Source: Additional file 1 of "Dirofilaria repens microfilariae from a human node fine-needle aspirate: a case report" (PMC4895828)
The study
The authors describe a 30-year-old woman living in northern Italy, with earlier travel to India, Santo Domingo and Australia, who developed transient skin swellings and a small painless subcutaneous nodule in the iliac region. They report how the cause was investigated by ultrasound, microscopy, molecular tests and serology.

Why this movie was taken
The nodule was sampled by fine-needle aspiration for parasitological, cytological and histological exams. The movie belongs to the prompt microscopic examination of the fresh aspirate as a wet preparation, before Giemsa staining. No fluorescent marker is described; contrast is that of ordinary transmitted light. There is a single panel: a bright illuminated disc on a black surround, apparently filmed through the microscope eyepiece (our inference). The disc changes position between the first and last frames, so shifts of the whole view should be separated from movement within the sample. Magnification, scale bar, frame interval and real duration are not given, and no clock is printed.

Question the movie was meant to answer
What does the fresh aspirated material contain, and does anything in it have a shape or behaviour that helps to explain the nodule?

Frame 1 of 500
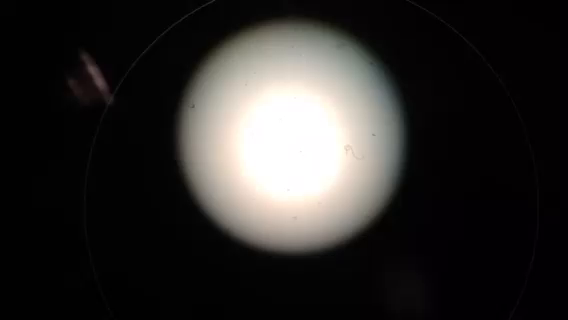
The aspirate samples a small space within the subcutaneous tissue: fluid from the nodule and whatever cells or organisms live in it. Transient swellings beside a painless nodule raise the possibility of a tissue-dwelling filarial worm, which the host walls off with inflammatory and fibrous tissue. In filarial infections generally, a mated female releases microfilariae, slender embryos that bend by contracting longitudinal muscles against a pressurised body cavity and flexible cuticle. In *Dirofilaria repens*, a mosquito-borne parasite of dogs present in Italy, humans are usually dead-end hosts in which the worm seldom produces them, so living larvae in a nodule would suggest a fertile female, and probably a male, nearby.

The fresh, unstained mount probes whether anything in the fluid is alive, since fixation and Giemsa would preserve shape but abolish movement. Now the fluid holds one slender, thread-like body, looped at one end and drawn into an open curve at the other, among sparse specks that could be cells, debris or dirt on the optics. Its smooth curves and apparently even width fit a microfilaria, but a fibre or fibrin strand could look similar. A single frame shows no motility, and without scale or internal detail the species stays open; bending independent of the specks would be the telling sign.

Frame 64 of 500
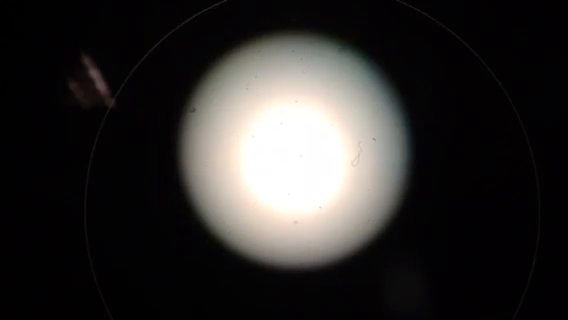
The thread is alive: it coils up and uncoils, which fits a motile microfilaria and makes a fibre or fibrin strand very unlikely. Its free end first extends nearly straight from the small loop, then draws in and hooks over. The whole body next gathers into a compact knot of loops, before reopening with a loop at one end, its long axis swung through most of a quarter-turn and its free end now reaching toward a nearby speck. A shift of the view would carry the body along without reshaping it, and passive flow would hardly fold and reopen one body so sharply.

In nematodes generally, muscles run only lengthwise; shortening one side while the other relaxes bends the body, and internal pressure and the elastic cuticle help it straighten. The larva probably does this here, yet its middle shifts by only about a sixth of its body length, perhaps because these bends fold and reopen without running along the body as a wave. Its vigour suggests functioning nerve and muscle after aspiration, strengthening the case for a fertile female in the nodule, though motility cannot identify the species.

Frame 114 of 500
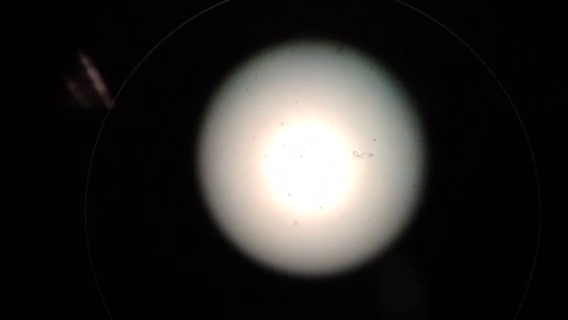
The larva runs through another coiling cycle, which turns its body about a quarter-turn but carries its middle only about a tenth of its length. From the open loop it first stretches its free end nearly straight, next folds into a tight bundle, then draws out across its former axis into a short, thick rod. This rod is only about half the body's length, so the larva is probably doubled along itself or seen edge-on rather than stretched. Finally the rod opens into a small loop at one end and a hooked tip at the other.

In *C. elegans*, acetylcholine drives body muscle while GABA relaxes the opposing side, and losing GABA slows undulation without abolishing it (PMC7986531). Repeated bending here therefore suggests that excitation still reaches the muscle, probably on the larva's own energy stores, but says less about inhibition. At this size viscosity usually outweighs inertia, so folding and unfolding probably gains little distance without a sustained travelling wave or a surface to push against. Neither head nor tail can be told apart, so direction and species remain open.

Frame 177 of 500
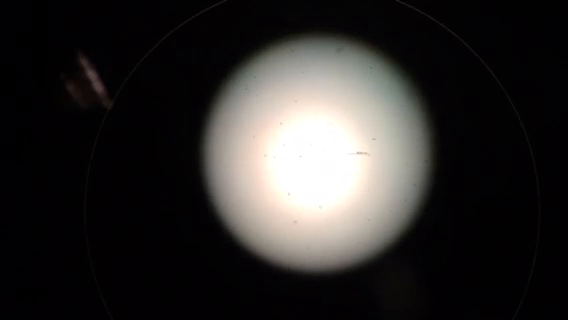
The larva keeps reversing its bends and may now be folding out of the plane of focus. It first straightens its free end away from a shrinking loop, then gathers into several curves. It reopens with the loop on the opposite side and that arm swung roughly crosswise, then spreads two arms from a small loop. Finally it narrows to an almost straight line, with a thin arm leading into a dense, knobbly stretch that fills the half nearer the speck. Since this line is only about half the length of the body, the dense stretch probably contains overlapping folds seen nearly edge-on, although blur or compression could exaggerate the flattening.

Nematode trunk muscles generally bend the body dorsoventrally, so a roll about the long axis would tip that bending plane; one optical view cannot confirm this. The small net displacement again fits thrashing in fluid rather than sustained crawling. Activity shows no clear decline, so the larva's neuromuscular system remains working, but its species is no clearer.

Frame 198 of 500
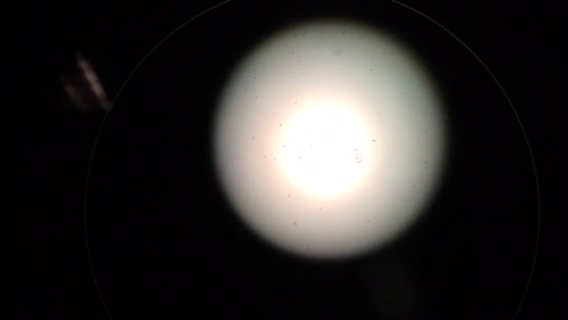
The larva opens from its narrow line back into loops almost at once, supporting the earlier reading that this line was a folded body seen nearly edge-on. A coil with one short free end appears first, then tightens into a many-looped knot. The knot draws out into two stacked loops, roughly crosswise to the former line; one end then straightens away from a small coil before being drawn back into a compact oval.

The simultaneous small loops and straighter arm suggest that different body segments contract independently, rather than the whole larva bending as one spring. In nematodes generally, local motor neurons and stretch feedback link neighbouring segments; here, probably, the bends form and reverse without settling into a sustained head-to-tail wave. That would explain why the larva turns yet remains near the same specks. Its neuromuscular activity shows no clear decline, but overlapping coils still hide the head and tail features needed for identification.

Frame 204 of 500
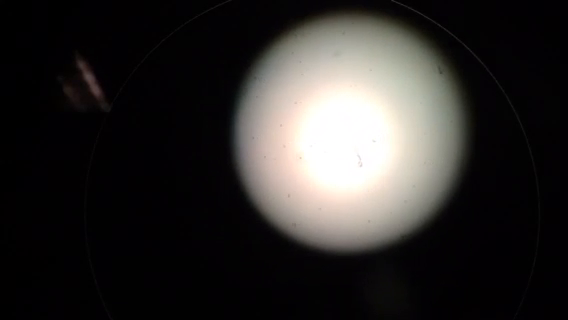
The larva unwinds from its compact oval and then concentrates its bending at one end. The oval first opens quickly into a broad hook; more gradually, the hook's curve tightens into a small loop while the rest draws out into a narrower, straighter arm. Loop and near part of the arm end up dark and short for the whole body, with a much fainter segment running on beyond them, so part of the larva is probably doubled along itself or tilted out of focus, though glare hides faint segments.

This sequence fits local control of the muscle: one region probably holds a strong one-sided contraction while its neighbour relaxes and is straightened by internal pressure and the cuticle. The larva still goes nowhere, so this is another posture change within the thrashing.

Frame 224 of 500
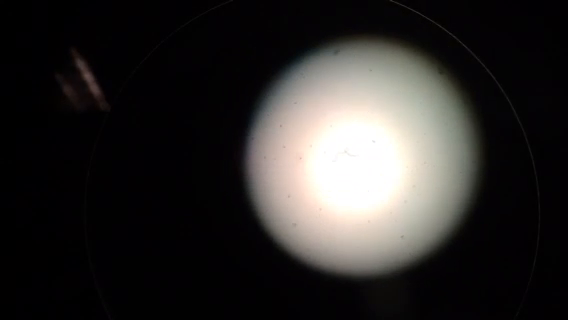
The larva holds a tight fold and then releases it, spreading into an open wave on one side of where it lay. It first draws its faint arm in, shortening to a dense, knobbly rod, and keeps roughly that rod for about half the interval. A loop then loosens at one end while a faint arm reaches out from the other, and the body quickly opens into a pale, slender line with a central crest and one hooked end. The line is about twice the rod's length, which supports my earlier reading that the short, dark arm was a doubled or tilted body: overlapping segments would darken it, and a single layer looks faint against the glare.

Probably strong one-sided contraction keeps the fold closed, and its relaxation lets internal pressure and the elastic cuticle reopen the body. Because the rod opens almost wholly away from the nearby speck, the middle of the visible body moves by more than half the line's length within a few frames, its fastest shift so far. Unfolding alone could produce some of this; where the larva next folds will show how much is real displacement. Its crest then stays nearly still, so the wave gives no clear sign of forward swimming.

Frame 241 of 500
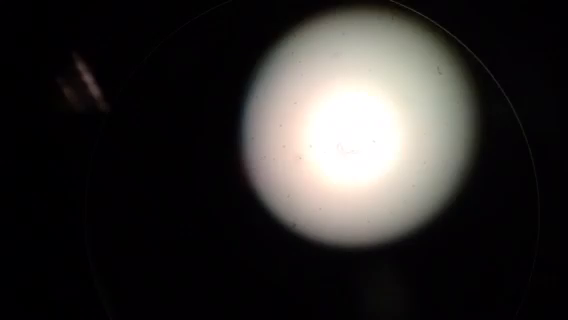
The larva turns its open wave into a new loop at the place it has just reached, so the wave did not lead into swimming, but the shift that came with it was real. At first the central crest stays put while the arm beyond it straightens and tilts. The hooked side then draws in quickly, and a small closed loop appears at the former crest. Over the rest of the interval this loop lengthens and widens, with an end crossing the body at its base, and the straight arm swings over and buckles into a shallow wave.

The larva has refolded here rather than where the rod lay, so the earlier opening carried it roughly a third of its body length. Probably it reached out to one side and then drew the rest of its body after it, although faint segments hidden by glare make this figure approximate. Muscle on one side of the crest probably contracts harder and closes an existing bend, then relaxes, while the neighbouring segment starts bending on its own. The larva makes no further progress beside its specks during this interval. It looks paler where it opens, which probably reflects fewer overlapping segments, glare or focus rather than weakening, since bending continues.

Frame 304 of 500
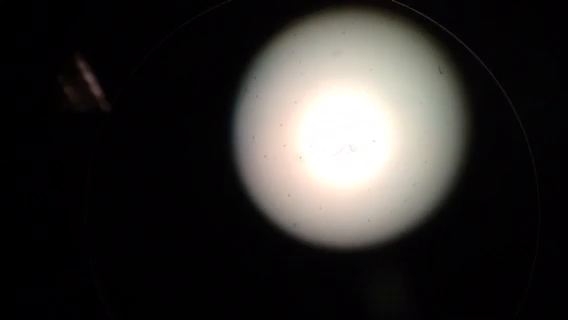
The larva goes through another full cycle of folding and reopening, ending with its bent part and straighter arm on opposite sides from before, but beside the same specks. It first spreads into a wave of alternating curves, then folds into a narrow, crosswise bundle. Next it extends a gentle arc from a small dark knot at one end. The knot stays in place while the arc rounds into nearly a ring, then opens as the body flattens into an arch with its ends tucked under. Finally, one arm straightens away from a hooked crest.

The alternating curves suggest that muscles on opposite sides contract at once in different segments. The knot probably marks one strongly contracted end, darkened by overlap, around which the rest bends; its release argues against a lasting attachment there. The reversed layout could mean that bends passed along the body or that the whole larva turned over, since its ends cannot be tracked. Thrashing continues without clear fatigue.

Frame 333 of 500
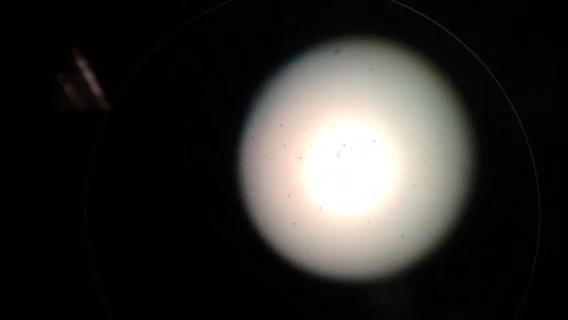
The larva runs from near-full extension to a tight knot and out again, swapping its looped and straighter sides once more. It first lengthens its straight arm while the crest flattens into a short, downturned end, one of its most open postures so far. The crest then hooks again and the whole body quickly gathers into a small cluster of loops. The cluster holds briefly as a short stub emerges, then becomes a small coil with an arm reaching the opposite way from the earlier one.

Probably one-sided contraction spreads from the crest into the formerly relaxed arm, then fades in one segment, letting pressure and cuticle push that part out. Because the swap passes through a knot, either end could have emerged, so it does not show a wave travelling along the body. The final broken, beaded look probably reflects glare hiding single-layer segments between darker folds, not injury. The larva stays beside the same specks, still without evident fatigue.

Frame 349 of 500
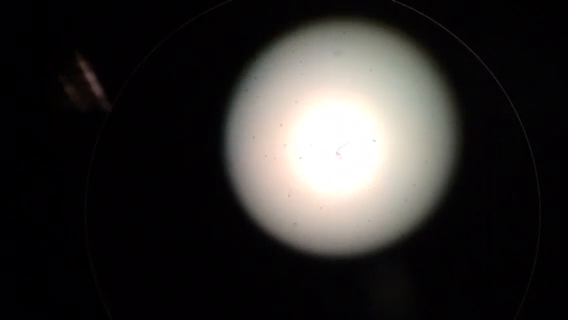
The larva lengthens one arm while tightening its other end, so opposite ends are doing different things at once. It first keeps its small coil, with a short arm ending in a dark tip. The tip then disappears as the arm grows longer and paler, while the coil closes into a dark knot. The arm continues to reach out more slowly, and finally the knot loosens into a small hook with a short stub.

The dark tip was probably a curled or doubled end that unrolled. Its loss as the arm lengthened supports overlap, rather than injury, as the cause of the earlier beaded look. Muscle in the arm probably relaxed, letting internal pressure and the cuticle straighten it, while one-sided contraction held the knotted end. The knot stays beside the same specks as the illuminated disc shifts, so reaching out gains no ground. Either end could be the head, and the larva's activity shows no clear decline.

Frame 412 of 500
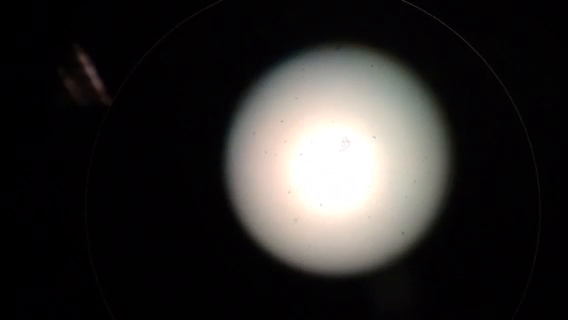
The larva shifts its tight bending from one end to the other, this time through an open posture rather than a knot. The knotted end first straightens into a tail while the former arm rounds into a broad hook, leaving nearly the whole body as one smooth, slender curve. It then closes into a ring with a short arm, folds lengthwise into a narrow loop, reopens as a wave of alternating bends, and finally gathers small loops where the arm first reached, with the tail pointing the opposite way.

Because the ends could be followed more easily into the hook, the first switch probably reflects muscle relaxing in one end as one-sided contraction builds in the other, not the whole larva turning over. The later ring and fold hide whether a bend travelled along the body. It remains beside the same specks, at most slightly displaced, so even alternating bends bring little progress. Its activity still shows no clear decline, and the final loops look clearer probably because the glare has moved off them.

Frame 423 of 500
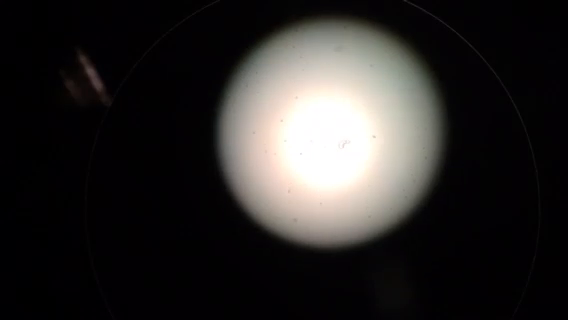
The larva recruits its last relaxed segment into the bending, coils up completely, then begins to release into a new posture, its long axis turned by only about a third of a right angle. For about the first half of the interval the small loops tighten only slightly, while the tail keeps its gentle curve. The tail then shortens and tucks in against the loops, leaving a compact double loop, which quickly opens into a hook on one side and smaller curves on the other.

Probably one-sided contraction spread from the looped end into the tail, whose muscle had been relaxed or only weakly active. The uneven pace, a held posture followed by rapid change, suggests contraction that is sustained and then switched rather than a smooth rhythm. In *C. elegans*, a model in which sensed bending switches the active muscle side at a threshold explains its swift muscle transitions (PMC8560089); whether this larva works so is a guess. The overlapping loops hide which end became the hook, so the new orientation could come from fresh bends or from the body rolling over. The larva remains beside the same specks, so this still brings no progress.

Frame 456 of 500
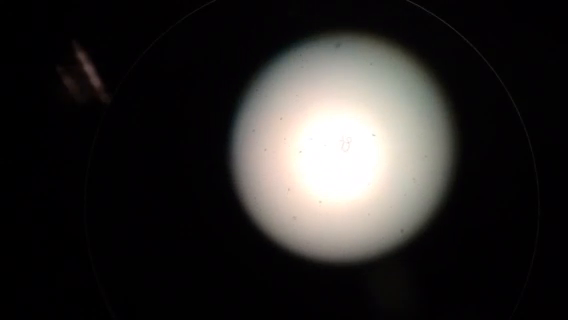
The larva releases one end into a long arm, then takes that arm back into bending until most of its body lies in loops. The small hook and curves open early, and the arm reaches out roughly crosswise while a compact bend remains at its base. That bend spreads into a small triangular loop with a curled end. The arm then hooks over, and the body settles into two stacked loops, finally with a short free end crossing beside them.

Muscle in the arm probably relaxed first and contracted on one side later, while the base stayed bent. The figure-eight outline fits opposite bends in neighbouring segments, though overlap hides the body's exact path. Where the outline crosses itself, one segment must pass over another, so the fluid is probably deeper than the larva is wide, which supports the earlier suggestion of folding out of focus. The larva remains beside the same specks, with neither net progress nor clear fatigue.

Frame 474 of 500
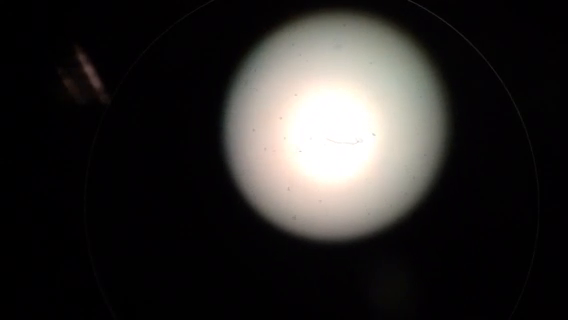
The larva releases most of its body from the figure-eight into a long arm while one end stays coiled. The larger loop opens into a U, then the arm unfolds quickly, and its remaining shallow bend flattens more slowly until it is almost straight. The small loop persists throughout, so this time the tightly bent end can be followed with reasonable confidence.

Straightening that slows near completion, without swinging into the opposite bend, fits muscle relaxation followed by recoil of the pressurised body and elastic cuticle against viscous drag, although gentle contraction on the opposing side could contribute. The looped end probably keeps its one-sided contraction. The free end and the loop move apart, the loop edging toward a nearby speck, while the body's midpoint barely shifts. This suggests that the larva is pushing out both ways from its middle rather than swimming, and the quick release shows no sign of fatigue.

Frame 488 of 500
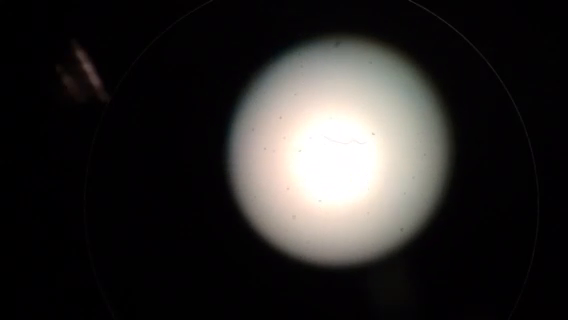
The larva releases its last loop and becomes one open wave, now with bends along the formerly coiled end. The loop first flattens against the arm, leaving a nearly straight line with a dark end. Because the wave that then appears quickly is still longer than this line, the dark end was probably a fold seen edge-on, with the tight contraction still held inside it. Its relaxation would let pressure and cuticle push the segment out, while muscles on alternating sides shape the crest and trough.

Over the remaining frames the crest and trough edge together toward the formerly looped end, while the opposite arm straightens and its tip reaches slightly the other way. This is a hint of a short travelling wave, which in undulating nematodes generally drives the body opposite to the wave. The shift is only about a tenth of the body's length and the arm's tip is faint in the glare, so reshaping alone could explain it. The larva stays beside the same specks, and its paleness fits a single unfolded layer rather than weakening.

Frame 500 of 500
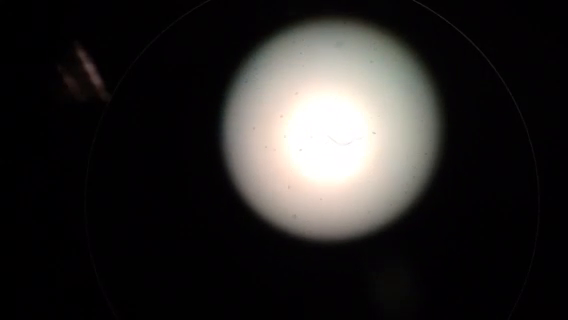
The larva carries its bends farther toward the formerly coiled end, then smooths into one broad arc. Crest and trough have now moved together by about a fifth of the body's length since the wave formed, which is better evidence for a short travelling wave. Ahead of them the end beside the speck curls into a small hook and then unrolls, while the opposite tip first reaches backward and then draws in. The trough settles back nearer mid-body, so the wave does not repeat and brings no clear progress. In the last frame the arc seems to sharpen and the end beside the speck to bend the other way, but glare makes one faint frame a weak guide. Probably muscle on one side now contracts along the middle of the body after the alternating contractions behind the wave have relaxed.

The movie ends with the larva still bending, without evident fatigue. The aspirate thus contains a live, thread-like nematode larva, most consistent with a microfilaria, and a fertile female in the nodule is the probable source. Motility cannot name the species; that needs stained head and tail features, or DNA.

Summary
A microfilaria-like nematode larva keeps bending in fluid from the nodule. In nematodes generally, lengthwise muscles contract on one side while internal pressure and an elastic cuticle help the body straighten. The larva starts as an open loop (frame 1), and coiling and uncoiling by frame 64 shows that it is alive. Around frames 100–110 and at frame 177 it is a short line about half its length, so it probably folds on itself or out of focus, and at frame 198 it is a compact oval. It holds a tight fold after frame 204, then opens quickly into a wave by frame 224. That opening shifts it by about a third of its length, and it refolds at the new place by frame 241. Between frames 304 and 423 its tight bends switch ends more than once, so body segments probably contract independently. After about frame 460 it opens out more than before: it releases a long arm by frame 474 and reaches its greatest extension around frame 491, when its bends travel about a fifth of its length along the body. No wave is sustained. It shows no clear fatigue, though the real duration is not given.

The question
The movie answers the question partly. It clearly shows that the aspirate contains a living, slender, flexible worm: self-generated folding and reopening (frames 1–64, 198–224, 304, 423 and 500) rules out a passive fibre. Its shape and thrashing best fit a microfilaria, making filarial infection a strong explanation for the nodule. The probable source is a fertile female there, though blood drawn in by the needle could also carry larvae. The adult worm is not seen. The setting makes *Dirofilaria repens* plausible: it rarely matures in people, but a traveller returning from India had recurrent swelling, a gravid worm and circulating larvae (PMC8153875). *Wuchereria bancrofti*, the most common cause of lymphatic filariasis in India (PMC4855865), also reaches needle aspirates. The movie cannot name the species, because scale, sheath, head and tail nuclei are unresolved. Stained morphology or DNA is needed.

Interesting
1. The larva thrashes vigorously but gains little ground (frames 1–500), and its one clear shift follows an unfolding (frames 214–241). Thin fluid alone is a poor explanation, since *C. elegans* swims in it with travelling waves. Newly hatched *C. elegans* make swimming postures but are often uncoordinated (PMC10939432), so an immature motor circuit is a guess here. Filming larvae in thin fluid, methylcellulose and a collagen gel would separate the two: if added resistance restores travelling waves, the surroundings matter most.

2. Tight folds are sometimes held, then released quickly (frames 204–224 and 412–423), and compact coils recur at uneven intervals. This could mean threshold-like, segment-by-segment switching of muscle, as modelled for *C. elegans* (PMC8560089). I am moderately sure of the pattern, less so of its mechanism. Faster, higher-magnification tracking, with drugs acting on acetylcholine or GABA receptors, could test it.

3. No host cells are seen moving with the larva, but this says little. If it has the roughly 360 µm length of *D. repens* microfilariae (PMC3933376), a white cell would span only about two image points. In *Brugia malayi*, human neutrophils attach to microfilariae in culture, helped by a heat-sensitive part of serum (PMC5234842). Whether this larva was newly released, poorly recognised or carrying unseen cells stays open. Higher magnification of the fresh aspirate, with stains for leukocytes and for antibody and complement on the larva, would test this.

